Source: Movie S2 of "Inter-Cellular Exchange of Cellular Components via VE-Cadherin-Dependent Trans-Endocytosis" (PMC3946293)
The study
The authors film fluorescently tagged VE-cadherin, an adhesion protein of endothelial cell-cell junctions, in living cultured cells. They ask how it behaves where two cells meet and whether the actin cytoskeleton plays a part.

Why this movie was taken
It is part of the work on the actin cytoskeleton. Two separately transduced populations of human umbilical vein endothelial cells (HUVECs) are cultured together. One expresses VE-cadherin fused at its C-terminus to EGFP (green, reports VE-cadherin made by that population). The other expresses LifeAct-TagRFPT (red, labels F-actin in that population only). No drug treatment is mentioned. Layout: three panels side by side of the same field: left green, middle red, right merge. Spinning disk confocal, 60x objective, single focal plane, one frame about every 1 min for 42 min (43 frames); the clock printed in each panel appears to read h:min:s. Playback is 10 frames per second. No scale bar is visible in the frames supplied.

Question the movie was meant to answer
How does the VE-cadherin-EGFP signal behave over time around the contacts between the two populations, and what is its spatial relation, if any, to F-actin in the LifeAct cell?

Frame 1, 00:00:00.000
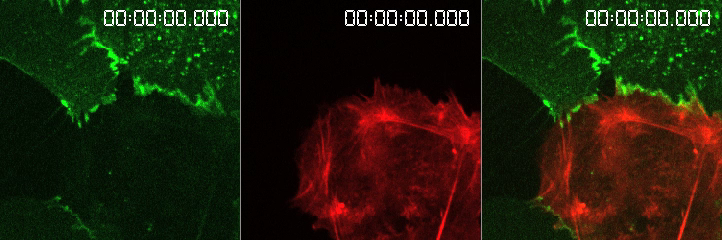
Endothelial cells hold a vessel wall together through VE-cadherin, whose extracellular domains bind VE-cadherin on the neighbouring cell while its cytoplasmic tail links through catenins to actin. In other work, such junctions are continually remodelled by actin-driven protrusion, pulling and endocytosis. Mosaic labelling separates the partners here: EGFP marks VE-cadherin made by one population, LifeAct marks F-actin only in the other. EGFP inside the LifeAct cell's territory would therefore be protein from a neighbour, either still attached to that neighbour or taken up.

At the start, the contacts look active rather than settled. VE-cadherin forms serrated clusters and short spikes where two EGFP cells meet the LifeAct cell, not a smooth line, and a small dark area at the three-cell corner is probably a gap. The LifeAct cell extends a ruffled, spiky margin that overlaps its neighbour's VE-cadherin in the merge, while a thick actin bundle runs roughly parallel to the contact, set back from it; it is probably contractile. The upper right EGFP cell carries many VE-cadherin puncta, possibly vesicles or surface clusters. Only a few faint EGFP spots lie over the LifeAct cell, and a single focal plane cannot say whether they are inside it.

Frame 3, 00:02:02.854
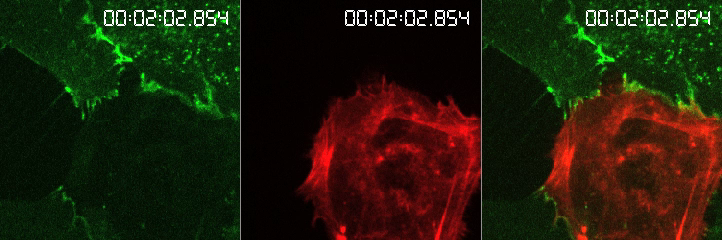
The LifeAct cell is reorganising its contractile actin, and its VE-cadherin contacts appear to be serving as anchor points. Along its left side, thin separate fibres merge within two minutes into a dense bundle, while the margin beside it draws inward and becomes concave. The margin stays pinned near the lower EGFP contact, and the fibres point toward the upper left one. This looks like actomyosin tension, probably myosin II pulling fibres together, although myosin is not labelled.

Away from the contacts, the cell also assembles a second kind of actin. Bright interior patches at one minute give way, by two, to a broken ring around an actin-poor centre, which suggests a burst of cortical assembly that clears actin behind it.

At the upper left contact, the neighbour's VE-cadherin now forms clearer parallel spikes, roughly in line with the LifeAct fibres, as expected if adhesions are stretched along the pulling direction. Faint actin extends into the dark three-cell corner, probably a thin protrusion entering the gap; VE-cadherin has not closed it. The few EGFP spots over the LifeAct cell give no clear sign of uptake.

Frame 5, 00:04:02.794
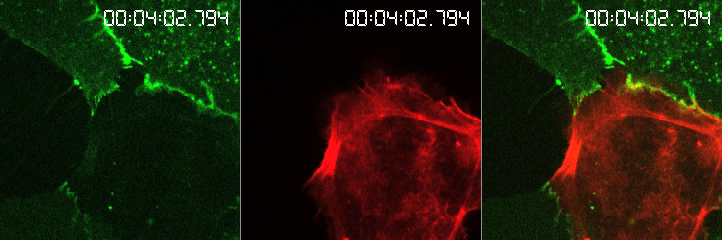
The LifeAct cell continues to gather its peripheral actin into contractile cables, and the neighbour's VE-cadherin is reshaped where they end. The left bundle compacts mostly within the first minute, then holds. Over the same two minutes, the parallel VE-cadherin spikes above it converge into one tapered tip in line with its upper end. The neighbour's corner is probably being drawn out by tension passed through the shared adhesion. The upper actin regains a continuous arc, with fibres fanning toward the three-cell corner.

Inside the cell, the actin ring widens within a minute and breaks up, leaving by 4 min a ragged front on the side away from the left bundle. It behaves like a travelling assembly front, separate from the cables.

Protrusion accompanies the pulling. Faint LifeAct signal extends past the VE-cadherin line under or over the upper right cell. The junction between the two EGFP cells straightens and its end reaches toward the corner, which LifeAct signal nearly fills, but continuous VE-cadherin is still missing.

A few EGFP spots lie over the lower left of the LifeAct cell, compatible with internalised neighbour protein but not proof of it.

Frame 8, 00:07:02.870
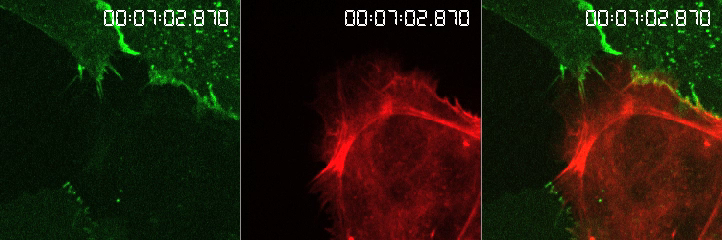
The LifeAct cell joins its contractile actin into one arc while protruding beyond it. The left bundle tilts and becomes continuous with the upper cable over the first two minutes, and a bright node then forms at the arc's apex, where fibres fan toward the three-cell corner. This probably distributes tension between adhesion sites. Outside the arc, faint actin spreads into the formerly concave margin and upward beneath or over its neighbour, so contraction has not meant retraction. The interior actin front fades at the far side of the cell, leaving an even cortex.

As thin actin fibres extend upward from the left bundle, the neighbour's single VE-cadherin tip opens into several longer fingers. The middle pair lines up with those fibres, supporting pulling through shared adhesions; the others diverge, suggesting several anchor points. VE-cadherin at the lower contact remains in separate spots rather than a continuous line.

LifeAct signal covers the corner without continuous VE-cadherin. The brighter EGFP spot shifts inward, but the cortical actin around it shifts almost as far in the same direction, so the spot is mostly carried with the cell and this is not evidence of vesicle transport.

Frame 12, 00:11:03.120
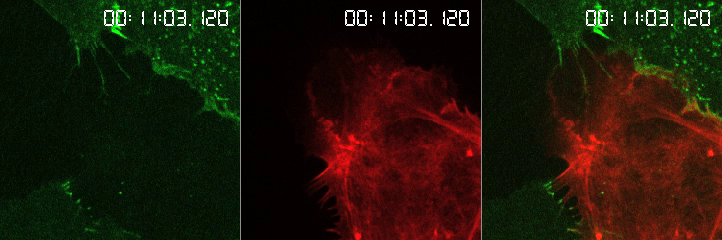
The LifeAct cell is dismantling its contractile arc and shifting toward spreading. The apical node disperses within a minute, the arc thins over the next few, and in the last minute its left bundle collapses into bright clumps and separates from the upper cable, which persists. This suggests local loss of tension, perhaps by severing or release. Meanwhile a faint actin sheet spreads up and left, probably by branched-actin assembly. In the last minute a roughly round, actin-poor area with a beaded rim opens in this sheet, and the clumps lie along its lower side, so they may be new assembly as well as remains of the bundle.

The neighbour's VE-cadherin fingers become thin threads, the longer ones lying over or under this sheet. Their tips move much less than their bases, which withdraw together with the end of the EGFP-EGFP junction, so the neighbour's retreat probably draws them out between anchored ends. The aligned actin fibres fade meanwhile, so pulling by those fibres alone is not enough.

At the lower contact, VE-cadherin spots persist beside pointed actin spikes with the margin scalloped between them, consistent with local anchoring. The EGFP spot has nearly stopped and dims, leaving uptake unresolved.

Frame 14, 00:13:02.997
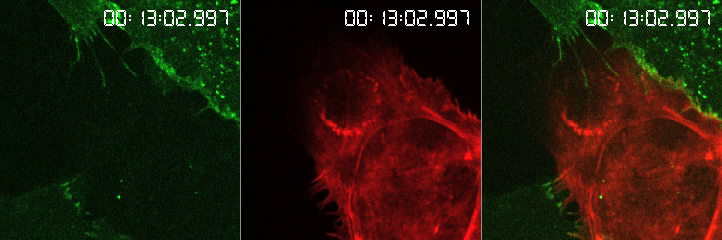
The LifeAct cell turns the area of its collapsed bundle into an actin ring. Within the first minute the clumps spread into a V of bright patches, and by the end they form a beaded crescent, the brightest part of a ring that tightens around an actin-poor area. This is too orderly for the debris of a collapsed bundle. A circular ruffle or podosome-like rosette fits, but one focal plane cannot separate them. A thin curved fibre further inside nearly links the upper cable to the left bundle.

The neighbour's middle VE-cadherin thread ends inside this ring. Its bright tip draws back a little toward its parent cell, and faint EGFP specks remain beyond it in line with the thread, so its thin outer end has probably broken up. Pieces of neighbour-made VE-cadherin may therefore already be separating over the LifeAct cell. Whether the ring helps cut the thread, or stretching does, is open.

At the upper right contact, VE-cadherin becomes a more continuous band beside short actin spikes. The EGFP spot at the lower left brightens again, so its dimming was not loss.

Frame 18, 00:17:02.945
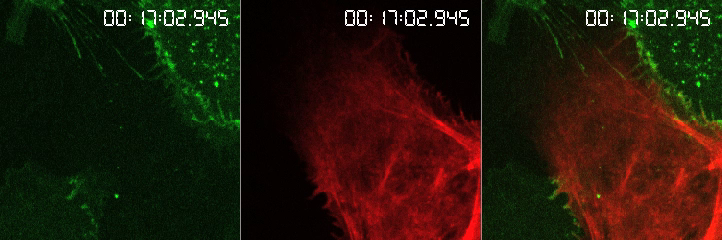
The LifeAct cell gives up the left half of its contractile arc and keeps only the cable facing the upper right contact. The thin connecting fibre loses its upper part within a minute; the remnant then shortens and slides toward its lower end over about two minutes, like a released fibre drawn to its remaining anchor. The upper cable straightens, while diffuse inner actin condenses into short new bundles.

The actin ring vanishes within the first minute. The VE-cadherin thread that ended in it survives in shortened form, with faint specks beyond its tip, so the ring did not engulf the whole thread.

As the upper left EGFP cell withdraws further, its threads straighten and become nearly parallel, but their ends behave differently. The left tip stays in place, the middle tip keeps drawing back, and the tip nearest the upper right cell is carried slightly further over the LifeAct cell. Neighbour retreat between ends of unequal anchorage explains this best.

At the upper right contact, the VE-cadherin band opens into a spiky network beside short LifeAct spikes, and a faint EGFP sheet extends past it. Overlapping protrusions are probably remodelling the adhesions. The EGFP spot at the lower left barely moves.

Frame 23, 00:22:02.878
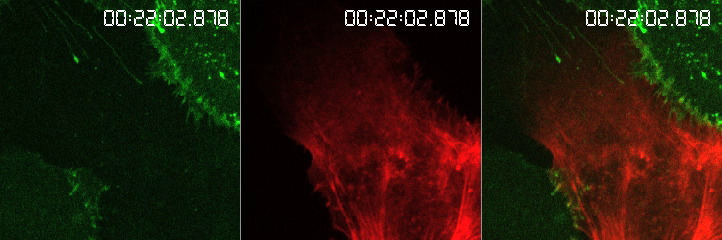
The LifeAct cell is assembling actin rings in bursts, so the earlier ring was not a one-off. Within a minute a large ring forms in its upper left sheet, then sharpens into beads and is gone a minute later. A smaller ring lower in the cell widens around an actin-poor centre before dispersing, and another small rosette appears centrally by the end. Such fast cycles suggest excitable actin assembly, as in actin waves or circular ruffles; one focal plane cannot tell which.

The ring reaches the end of the neighbour's middle VE-cadherin thread, which has drawn back to its edge by 19 min; by 22 min an EGFP speck lies separate beyond the thread. The left thread, whose tip stays outside the ring, does not recoil: a thickening slides along it and merges into a bright bulb at its nearly fixed tip, as if membrane and VE-cadherin gather there. The longest thread keeps its anchored tip and thins.

The upper cable shortens and frays. The lower EGFP neighbour pushes a faint lobe over the LifeAct cell and then lines its rim with VE-cadherin. The EGFP spot runs quickly inward past that lobe over about three minutes while nearby cortical actin hardly shifts, the first movement here that fits vesicle transport; it then dims and is lost.

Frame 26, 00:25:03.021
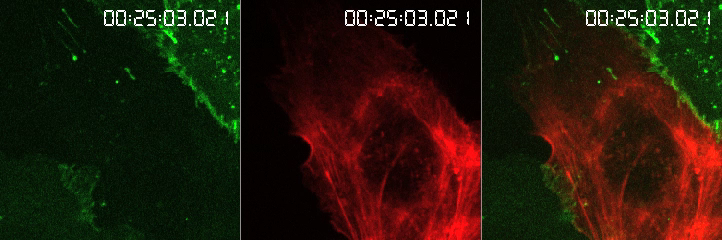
The LifeAct cell now sends one actin front outward from the small central rosette, clearing fine actin behind it. The front widens steadily over three minutes into a rim around a broad actin-poor area. This fits a travelling actin wave, probably assembly at the front and disassembly behind, although some focus shift could deepen the dark centre. A curved fibre and small puncta persist inside, so the clearing spares some bundled actin.

The neighbour's longest VE-cadherin thread breaks within the first minute. Its far end is left over or under the LifeAct cell, then shortens into a compact bar, so neighbour-made VE-cadherin can detach from its parent cell. Just after the break the front had covered only about half the distance to this piece, making stretching between anchored ends the likelier cause. The bulb on the left thread stays put while its own thread fades.

A bright EGFP spot is seen again at 23 min close to where the moving spot was lost, probably the same spot back in focus, then disappears. Uptake remains unproven.

At the upper right contact, spiky VE-cadherin tightens into a narrower, straighter band and the LifeAct margin smooths. Left-side fibres sharpen beside a concave edge, consistent with renewed tension.

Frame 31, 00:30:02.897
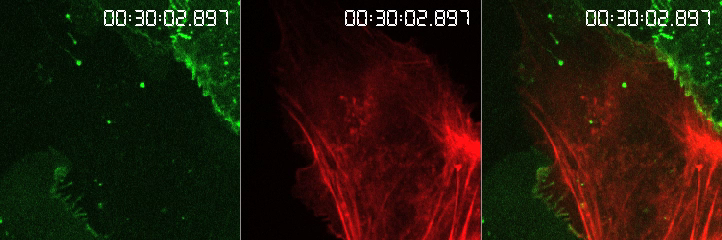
The LifeAct cell's actin wave ends near its upper margin, and its cortex recovers behind it. The front reaches the detached VE-cadherin bar at 26 min, thins, and is lost by about 27-28 min; fine actin then refills most of the clearing and the curved fibre fades. A cluster of bright actin puncta appears in the upper left at the end, with a small EGFP spot among them.

The bar was already shortening before the front arrived and rounds into a spot just after it passes, so the wave may assist but is not needed to start compaction. Each remaining thread also shortens from its parent-cell end into a single bead at its tip. This fits broken retraction fibres collapsing onto anchored ends, or entering vesicles.

A dim EGFP cell, probably the neighbour that withdrew, spreads back over or under the upper LifeAct cell beside the upper right cell, as a faint sheet with a thin VE-cadherin line. Contact can thus be remade after retreat.

Tension probably shifts to two anchored systems: fibres converge on a dense focus near the upper right contact, and left-side bundles lengthen. At the lower contact, the VE-cadherin mesh becomes a comb of spikes set at an angle to those bundles.

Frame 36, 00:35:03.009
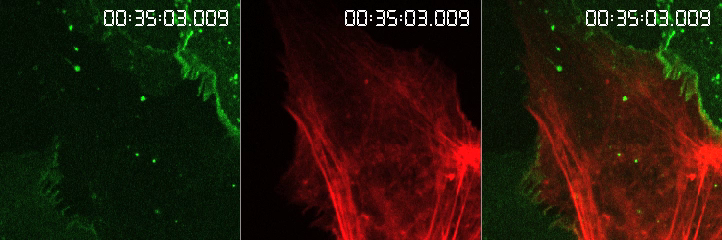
The LifeAct cell consolidates its anchored cables while the overlap with its neighbours is rebuilt. The upper left actin puncta disperse within a minute without launching a wave. Left-side fibres then merge into thick, nearly parallel bundles, and the dense focus persists with longer fibres fanning from it, probably sustaining tension. Outside the left bundles, a lamella still spreads over or under the lower neighbour, and that neighbour extends up beside them with a thin VE-cadherin line; spikes persist below it.

The upper right VE-cadherin comb splits into two states after about 32 min. Its lower half becomes a continuous band beside a concave LifeAct margin edged by thin actin, consistent with a junction under tension along its length. Its upper half forms longer fingers. Beside them, the returning dim EGFP neighbour broadens its sheet across the upper LifeAct cell and rebuilds a VE-cadherin line and a junction with the upper right cell.

The rounded VE-cadherin remnant survives, but nearby actin structures shift similarly, so its drift does not indicate independent transport. Two EGFP spots appear centrally by 33 min without a traceable origin, possibly vesicles entering focus; uptake remains unproven.

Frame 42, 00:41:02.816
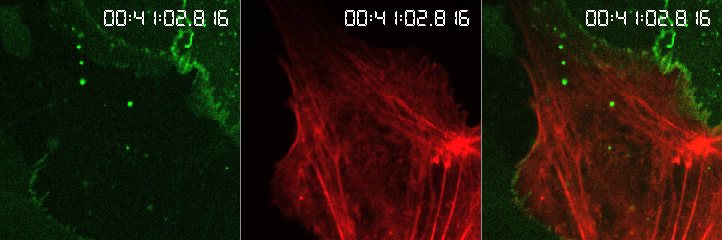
The LifeAct cell switches from pulling on straight junctions to spreading beneath or over its neighbours while keeping its contractile core. On the left, the thick parallel bundles loosen into thinner fibres, and by about 37-38 min a bright actin arc edges the newly concave margin, probably carrying tension between anchors. Below it, the lamella advances as a rounded lobe. The neighbour's VE-cadherin comb moves outward with it and its spikes shorten toward a thin curved line, so adhesion is repositioned rather than simply lost.

At the upper right contact, the continuous VE-cadherin band broadens into a diffuse mesh after about 38 min as the LifeAct margin turns spiky and bulges outward. The junction-under-tension state was therefore short-lived; interdigitating protrusions probably spread the adhesions over a wider overlap. The returning dim neighbour keeps its sheet and VE-cadherin line over the upper LifeAct cell and comes up to the row of EGFP beads, each the leftover tip of an earlier thread.

One of the two central EGFP spots fades. The remnant and the brighter central spot approach each other, so whole-field drift cannot explain both. Cortical actin near the remnant moves much as it does, so inward cortical flow is the simpler explanation than vesicle transport, and uptake remains unproven.

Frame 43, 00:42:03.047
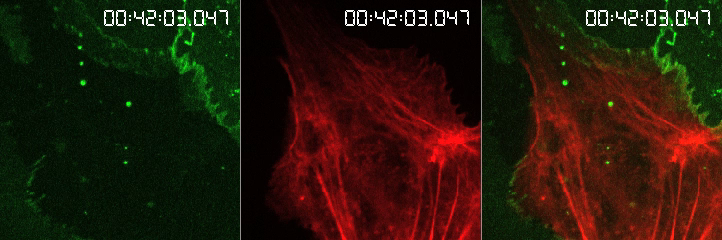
The LifeAct cell keeps its anchored contractile core in this last minute while both contacts continue to remodel. At the upper right, the diffuse VE-cadherin mesh sharpens into a comb of teeth as the LifeAct margin forms coarser spikes, consistent with adhesions gathering between interdigitating protrusions. At the lower contact, VE-cadherin again breaks into short separate spikes along the lobe, so the thin curved line did not mature into a continuous junction.

The dense actin focus flattens, and one fibre below it no longer clearly reaches it. That is probably local release, though the fibre's end could have left the focal plane. Beside the persistent left arc, actin clears from a small pocket, possibly by local disassembly.

Two central EGFP spots are visible again, so the earlier fading need not mean loss; a spot may have returned to focus. The VE-cadherin remnant persists, showing that detached neighbour protein remains with the LifeAct cell, but not whether it is inside.

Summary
Endothelial cells couple through VE-cadherin, whose tails link via catenins to actin, so each contact is shaped by pulling and protrusion from both sides. Here the LifeAct cell first gathered peripheral actin into a contractile arc (2-7 min) while spreading beyond it. The upper left neighbour's VE-cadherin was drawn into spikes and fingers, some in line with LifeAct fibres at 7 min. As the arc came apart (by 11-17 min), that neighbour withdrew and its fingers became long threads. The middle one drew back and left specks (from about 12 min), the left one gathered material into a bulb at its nearly fixed tip by 22 min, and the longest broke at about 23 min, leaving a remnant that had rounded up by 28 min. Actin fronts and rings crossed the LifeAct cell at about 1-5 min and again between about 11 and 28 min. From about 27 min a dim EGFP cell, probably the same neighbour, spread back over the upper margin. Later, anchored bundles and a dense focus dominated, while the upper right and lower contacts kept switching between bands, combs and meshes. At 42 min, compact EGFP spots remained over the LifeAct cell.

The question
The movie answers it partly. It shows clearly that VE-cadherin-EGFP is drawn from its parent cell into spikes and threads (7, 17 min), that one thread detaches (about 23 min), and that compact EGFP spots persist within the LifeAct cell's territory (30, 42 min). Most spot drift is shared with the surrounding cortex. The exception is one spot that ran inward by about 15% of the field height in three minutes (17-20 min) while nearby actin barely moved, the best sign of vesicle transport here. Together this suggests transfer and probably uptake of neighbour VE-cadherin, but a single focal plane does not prove internalisation. The relation to F-actin is close but changeable: spikes align with fibres at 7 min and interlock with protrusions at the upper right, yet threads persist after those fibres fade. No lasting actin coat is evident around the spots. Without actin perturbation in this movie, need for actin is untested here.

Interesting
1. Actin assembles in rings and widening fronts that clear fine actin behind them (about 2-5 and 11-28 min). In fibroblasts, circular dorsal ruffles cycle in this way as an active medium (PMC4289068). I am confident of the pattern, less of the mechanism. The largest front reached the detached remnant at 26 min, after the thread had already broken and begun to shorten, so it did not start either event. Z-stacks with Arp2/3 and PIP3 reporters, plus CK-666, would test it.

2. Several VE-cadherin threads each shortened into one bead at the tip, forming a row still visible at 42 min. They could be retraction-fibre ends left behind by the withdrawing neighbour, a source of membrane transfer separate from endocytosis at stable junctions. I am moderately sure. A membrane dye, surface quenching of an extracellular tag, and dynamin inhibition would separate these routes.

3. The upper right contact alternates between a narrow band (about 25 and, in its lower half, 32-35 min) and a mesh or comb (17, 38-42 min), roughly as the LifeAct margin smooths or turns spiky. In other HUVEC work, intermittent lamellipodia overlap the neighbour, form VE-cadherin plaques, then retract and cluster them into the junction (PMC7815704), which would fit. This is tentative, from one contact; longer movies with a VE-cadherin tension sensor and optogenetic Rac or Rho control would test it.

